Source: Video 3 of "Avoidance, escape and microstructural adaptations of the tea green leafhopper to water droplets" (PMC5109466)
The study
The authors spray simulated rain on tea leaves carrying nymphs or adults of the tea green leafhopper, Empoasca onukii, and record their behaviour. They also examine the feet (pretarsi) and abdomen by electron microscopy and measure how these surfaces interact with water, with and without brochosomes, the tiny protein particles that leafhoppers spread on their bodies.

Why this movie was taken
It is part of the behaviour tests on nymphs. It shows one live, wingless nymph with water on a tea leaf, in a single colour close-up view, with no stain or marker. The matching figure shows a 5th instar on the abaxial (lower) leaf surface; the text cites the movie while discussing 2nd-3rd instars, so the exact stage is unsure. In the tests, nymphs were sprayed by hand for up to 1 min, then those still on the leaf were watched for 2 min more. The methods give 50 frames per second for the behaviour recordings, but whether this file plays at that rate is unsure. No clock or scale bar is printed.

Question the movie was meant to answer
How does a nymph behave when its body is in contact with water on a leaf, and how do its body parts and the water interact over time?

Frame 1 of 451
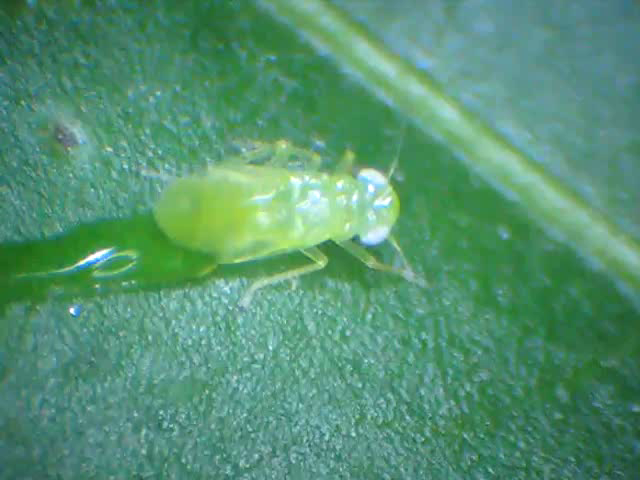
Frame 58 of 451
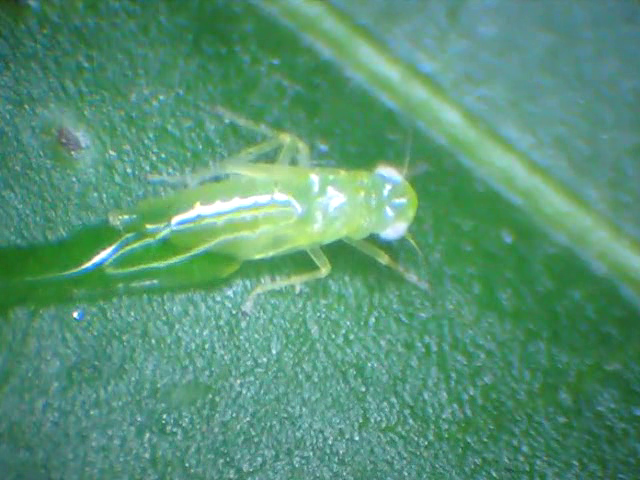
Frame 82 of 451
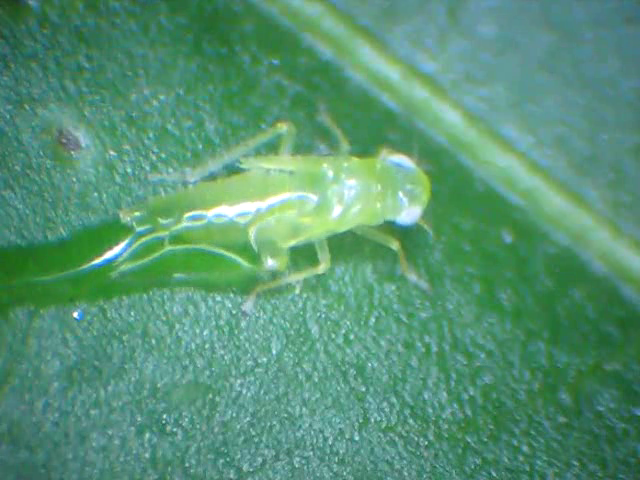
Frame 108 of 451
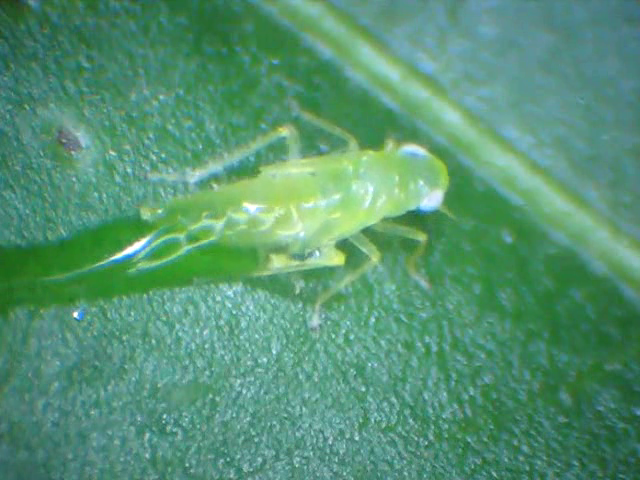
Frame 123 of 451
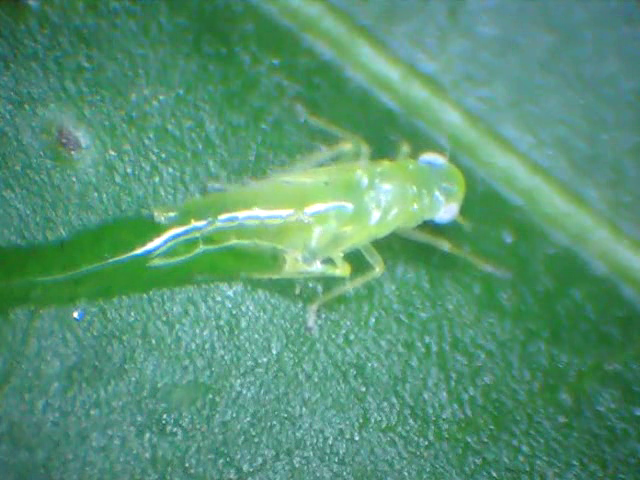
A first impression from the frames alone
Stepping and abdomen raising alternate: visible steps occur only while the abdomen is down. The visible foot placements fall in the abdomen-down periods (about 70-159 and 274-330). During the raised periods (1-11, about 189-229 and 340-426) the visible feet stay planted and the head only creeps forward. The head gains most of its distance between raises. The notes describe stepping and raising separately but not this apparent exclusivity. Possible explanations (inference): raising needs a braced stance; level walking keeps the centre of mass low while water pulls backward; or raising is a pause posture unrelated to water. With only three raised periods, one already under way at frame 1, chance is possible.

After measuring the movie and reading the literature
Wet leafhopper nymph stops stepping when abdomen lifts
In one film of one young tea leafhopper trailing a strip of water, all 11 counted bursts of leg movement came while its abdomen was down on the water, and none came during three periods with the abdomen lifted.

What this film cannot test comes first. It shows one wet nymph with three raised periods. There is no dry nymph, no side view and no second nymph large enough to score. The cause is therefore open.

What is seen is clear. The nymph drags its hind body along a strip of water on a leaf. I scored leg motion beside the body, with bare leaf as control, and checked bursts by eye. All 11 bursts between frames 14 and 390 fall while the abdomen is down or just touching down; none falls in a raised period. The measure does see real swings, such as the far hind leg at 246 and the near leg at 323-327. Later, while the camera moves, the same leg arrangement persists by eye. The head advances about 0.5 pixel per frame between raises and 0.25 during them, so the body creeps over planted feet.

Several results weaken the link. Shifting the raised periods along the leg record gives a probability of about 0.05, and 0.06 to 0.15 when any one raise is left out. Shuffled bursts give smaller values, but bursts come in runs and are not independent. The relation is one-way: the legs also rest while the abdomen is wet, and they stop 14 to 30 frames before a lift. Each timed raise sits inside a longer pause. In two of two complete cases the legs restart at, or within about seven frames of, the abdomen touching water again; a third re-wetting is cut off by the end of the film.

The order fits an escape in phases: pull forward and free the legs, plant the feet, then peel the abdomen off the film. The paper's measured foot grip and abdomen adhesion make bracing plausible. Yet the feet stay planted long after the abdomen is free, which a brace would not need and a simple pause would explain. Posture and wetness also change together, so renewed wetting could start the legs.

The paper's Figure 1 shows both postures and calls the raised one 'crawling away', but its text, Methods and table do not describe lifting or its timing against steps. Searches found no report of this alternation. It is a real, small detail of one animal's behaviour, worth scoring in more nymphs, wet and dry.

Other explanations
1. Rest pause with the abdomen held out of the water. For: long stillness that begins before the lift and outlasts the peel (2 of 2 timed raises). Against: the head still creeps at half speed. Likelihood 0.3.
2. Wetting, not posture, drives stepping. For: legs restart at or within about 7 frames of re-wetting in 2 of 2 complete cases. Against: wet and still at 160-187 and 313-321; the third re-wetting shows no swing in the few frames left. Posture and wetness are fully confounded. Likelihood 0.15.
3. Chance in one animal: circular P about 0.05, up to 0.15 with one bout left out. Likelihood 0.12.
4. Hidden small steps: far legs and feet are partly covered by body and vein; the clear near middle and front feet stay still in the raised bouts. 391-417 is scored only by eye. Likelihood 0.02.
5. Excretion or grooming: no droplet or rubbing seen at the abdomen tip in close views of raised bouts 2 and 3. Likelihood 0.01.

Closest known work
PMC5109466 (source, opened) is the nearest: same animal and both postures, but no lifting or step timing described. What is left as new is only the order in one nymph: 11 of 11 leg bursts outside raised bouts.
PMC5454290 (opened, passages): leafhopper hind-foot platellae touch in jumps and almost never in standing or walking; nothing on abdomen lifting in the passages read.
PMC3677883 (opened, passages): psyllid abdomen bending for excretion; different posture and purpose.
PMC8445081 (abstract opening only): terrestrial caterpillars moving actively on a water surface; no step-and-peel in what was read.
PMC5740276 (abstract opening only): leg load coordinates stepping in stick insects; a possible general mechanism.

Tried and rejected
A colour mask for abdomen length failed when the abdomen was wet; posture was read from dorsal highlight, yellow area and direct viewing. Head tracking is not trusted after ~394, so the last raised speed uses frames 345-388. Leaf tracking across the camera move failed (patch match about 0.3). Motion flagged at 446-448 was water and abdomen edge, not a leg, so P = 0.014 from counting it is not used. The shuffles (0.011, 0.0007) are not relied on, because leg bursts come in runs. Excretion was looked for and not seen.

